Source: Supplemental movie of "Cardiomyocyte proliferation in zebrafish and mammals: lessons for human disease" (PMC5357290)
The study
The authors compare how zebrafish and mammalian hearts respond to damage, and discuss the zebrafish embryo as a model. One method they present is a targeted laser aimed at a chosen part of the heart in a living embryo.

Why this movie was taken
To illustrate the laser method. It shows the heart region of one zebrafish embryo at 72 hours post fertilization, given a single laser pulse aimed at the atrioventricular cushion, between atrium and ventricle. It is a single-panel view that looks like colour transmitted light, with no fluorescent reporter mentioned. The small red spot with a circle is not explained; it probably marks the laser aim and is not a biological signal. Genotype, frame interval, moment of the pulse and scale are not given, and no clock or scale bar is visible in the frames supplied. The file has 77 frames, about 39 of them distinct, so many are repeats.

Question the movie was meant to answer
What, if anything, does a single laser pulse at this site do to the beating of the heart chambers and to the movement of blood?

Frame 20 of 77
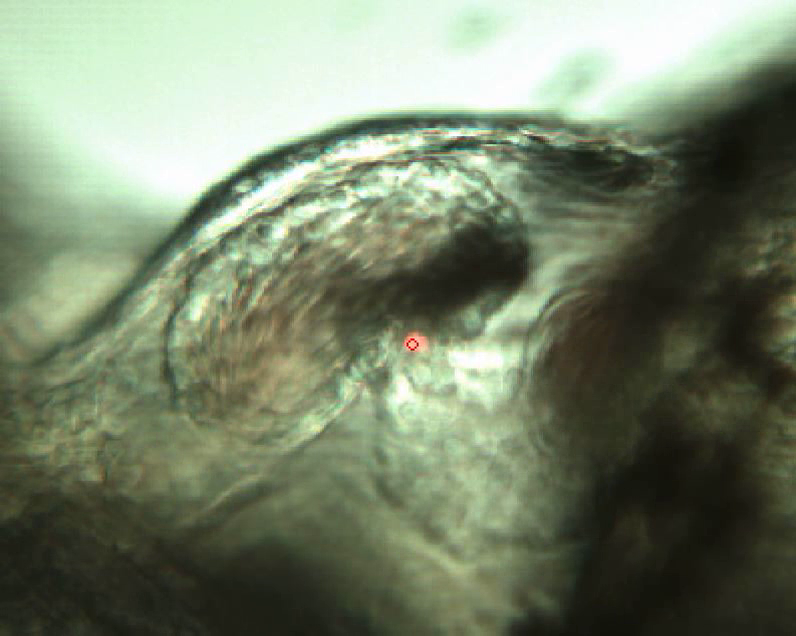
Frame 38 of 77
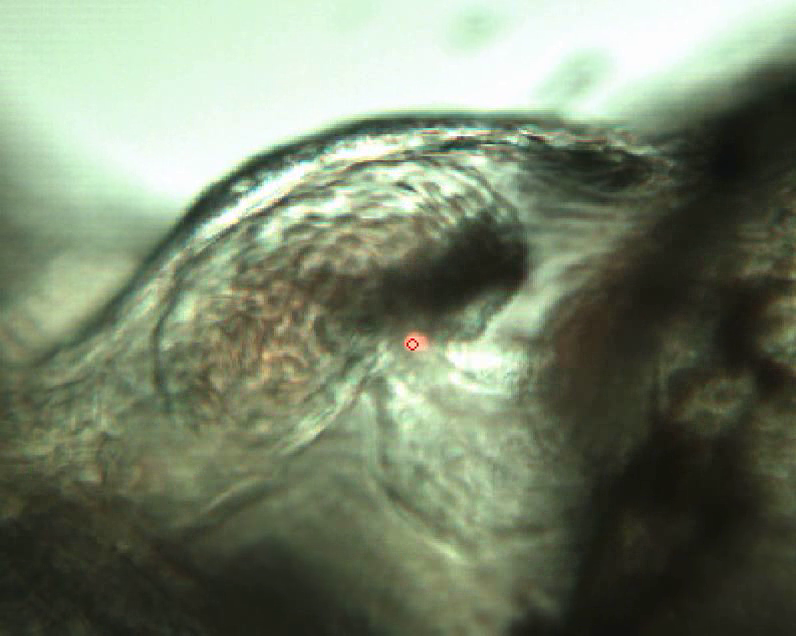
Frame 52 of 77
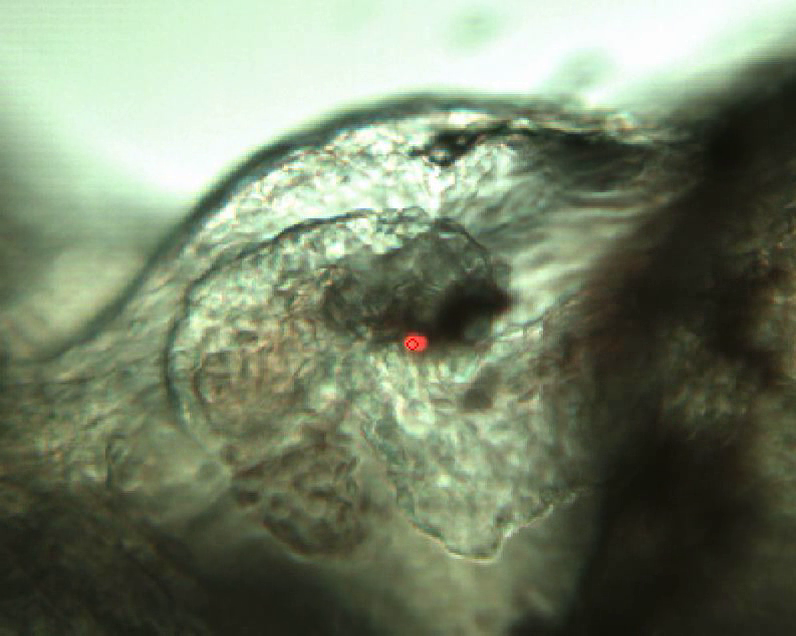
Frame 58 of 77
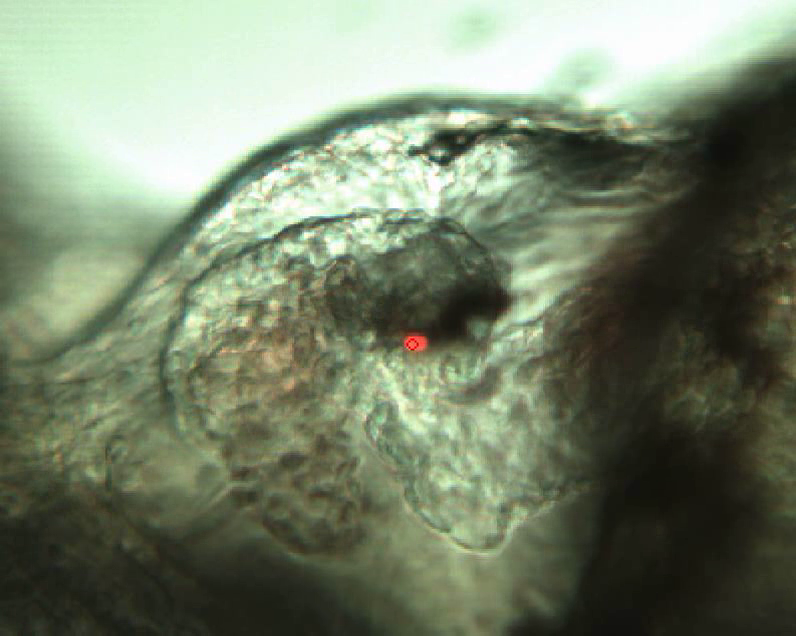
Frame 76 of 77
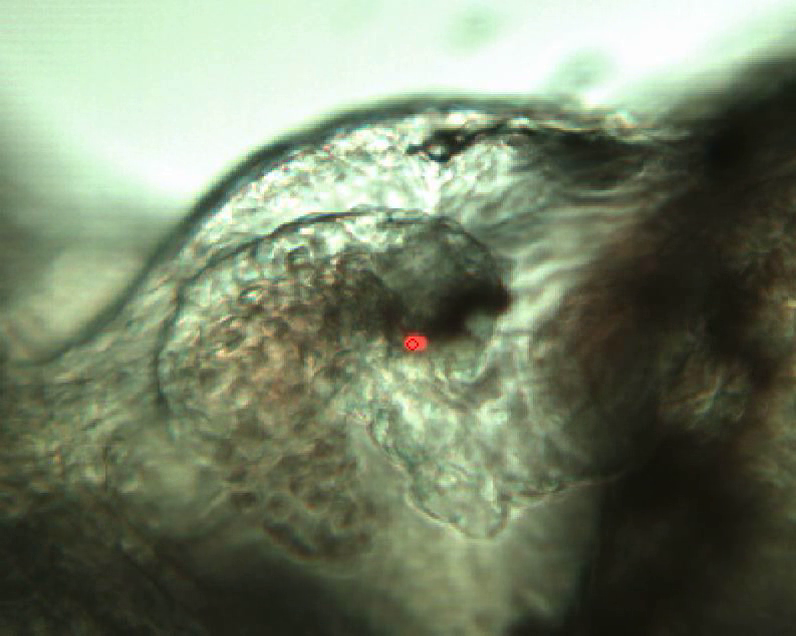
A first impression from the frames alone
Ventricle regains blood without visible beats. Frames: the ventricle is drawn in and pale at frame 46. Its wall then eases outward and haemoglobin tint and resolved erythrocytes increase until frame 76, with no pumping. Inference: a strongly contracted ventricle slowly relaxes and draws in blood, from the atrium through a canal that is still open or no longer valved, or backward from the outflow. A lumen that reopens argues against permanent contracture of the whole chamber and may be an early step before rhythm returns. Cells settling into the focal plane could add to the tint.

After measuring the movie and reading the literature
Laser-stopped ventricle slowly relaxes and reddens
In one zebrafish embryo whose heart was stopped by a laser pulse, the squeezed and pale ventricle slowly widened and regained much of its blood colour without a single beat, although the route by which that blood arrived cannot be seen.

This is one embryo, one pulse and one focal plane. Tests that would settle the source of blood (volume in three dimensions, labelled cells, calcium) cannot be run, and following cells across the presumed canal showed no transit.

Before the pulse atrium and ventricle exchange haemoglobin colour in antiphase, with a period of 9.2 file frames. At frame 44 the picture changes abruptly and beating stops; frames 46-76 contain no beat.

The observation holds. At frame 46 the ventricle is paler than any of its four sampled end-systoles (436 against 769-883); by frame 76 it reaches 2200, about 68-76% of three earlier peaks. Tint rises in 26 of 35 ventricular boxes and in 0 of 30 static boxes. A flow-carried outline grows 25.5% (range 21-29% over 60 redrawn outlines), and mean tint rises inside it. Static tissue does not drift or refocus. One detail is wrong: the reddening is central and inner, while the outer curve and roof stay pale. Better-resolved cells are a visual impression without a matching rise in sharpness.

The best reading is ordinary mechanics. A ventricle stopped in strong systole relaxes, and probably takes in blood. Relaxation is seen; passive recoil as cause, and net entry rather than rearrangement in depth, are inferred. Colour and area rise together within one distinct frame, so I no longer claim that the wall leads. The change is slow: a time constant near one former beat, against one distinct frame for normal filling.

The source is open. The atrial outline shrinks 14%, but its tint loss is about a quarter of the ventricular gain. Texture moves along the ejection axis, which counts against simple backflow from the outflow in this plane. A brown cell mass, probably pericardial bleeding, appears at the pulse beside the ventricle. It stays constant, so it is not a feeder, but it may tint the border.

The expansion argues against permanent contracture of the whole chamber in this embryo. Whether it precedes recovery of rhythm is untested, as no beat returns in the clip.

The legend reports arrest, later recovery and ventricle-to-atrium regurgitation, not refilling; neither main figure nor Figure S1 shows it. The nearest paper, PMC3819623, reports a 2-4 second pause and mild bleeding, and I found no description of filling there. What is new is one measured time course within a known pause, so interest is low to modest.

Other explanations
1) Rearrangement of cells already in the lumen, in depth or by circulation. For: patches drift together up and right after f56 with mostly good matches; the outer lumen stays pale while the core reddens; no entry is seen. Against: mean and integrated tint both rise inside a growing moving outline. One plane cannot exclude it. Probability 0.22 as the main cause.
2) Brown cell mass overlying the ventricle (looks like pericardial bleeding; appears f42-46, tint 561->1230). For: the border boxes darken and one exceeds its beating range about sixfold. Against: the mass then holds at 1339-1528, its cells barely move, and boxes well away from it rise too (for example 0.138 at x255, y290). Probability 0.1 as the main cause; likely a minor contributor near the border.
3) Backward entry through the outflow. Against in this plane: texture moves along the ejection axis, toward the outflow. Recirculation could hide it. Probability about 0.15 as the source.
4) Drift, focus, colour or display artefact: static controls flat; 0.03.
5) A cut at f43/44: static tissue is continuous and f44 is blurred, but it cannot be excluded; it would change the delay after the pulse, not the later change.
6) Permanent contracture of the whole chamber: against, because the outline expands. A locally rigid region is not excluded.

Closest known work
Nearest: PMC3819623 (opened), same group, laser model and 72 hpf age, pulse to mid-ventricle. Same: 2-4 s pause, then bradycardia recovering over 2-3 min, mild pericardial bleeding; valvular regurgitation and prolonged conduction block in some non-gated pulses. A search of it for relaxation, filling and dilation returned no description of them during the pause. Its movies could not be viewed. Left as new: only the measured shape and colour time course of one ventricle during the pause after a canal-site pulse.
PMC5994995 (opened): pulsed infrared reversibly stops embryonic quail hearts for seconds; species and exposure differ; no refilling in the passages read.
PMC4696495 (opened): laser injury lowers ejection fraction at 2 h, recovering by 24 h; nothing on the first seconds in the passages read.
PMC6831700 (title and abstract opening only): valve ablation increases retrograde canal flow; heart still beating.

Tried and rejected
Withdrawn after a further test: wall motion leading colour (half-times under one distinct frame apart).
Rejected: drift, focus and colour artefact; the leaked mass as feeder (its tint does not fall, cells barely move).
Came out against the reading: no cell transit at the canal; atrial loss covers about a quarter of ventricular gain; outer-curve and roof boxes do not redden; no sharpness gain.
Discarded: darkest-edge atrial tip trace and its fit; wall fit rests on some wrong edge picks; early flow f46-50 has large residuals. Searches for passive refilling in arrested embryonic hearts found no direct match, which does not show absence.

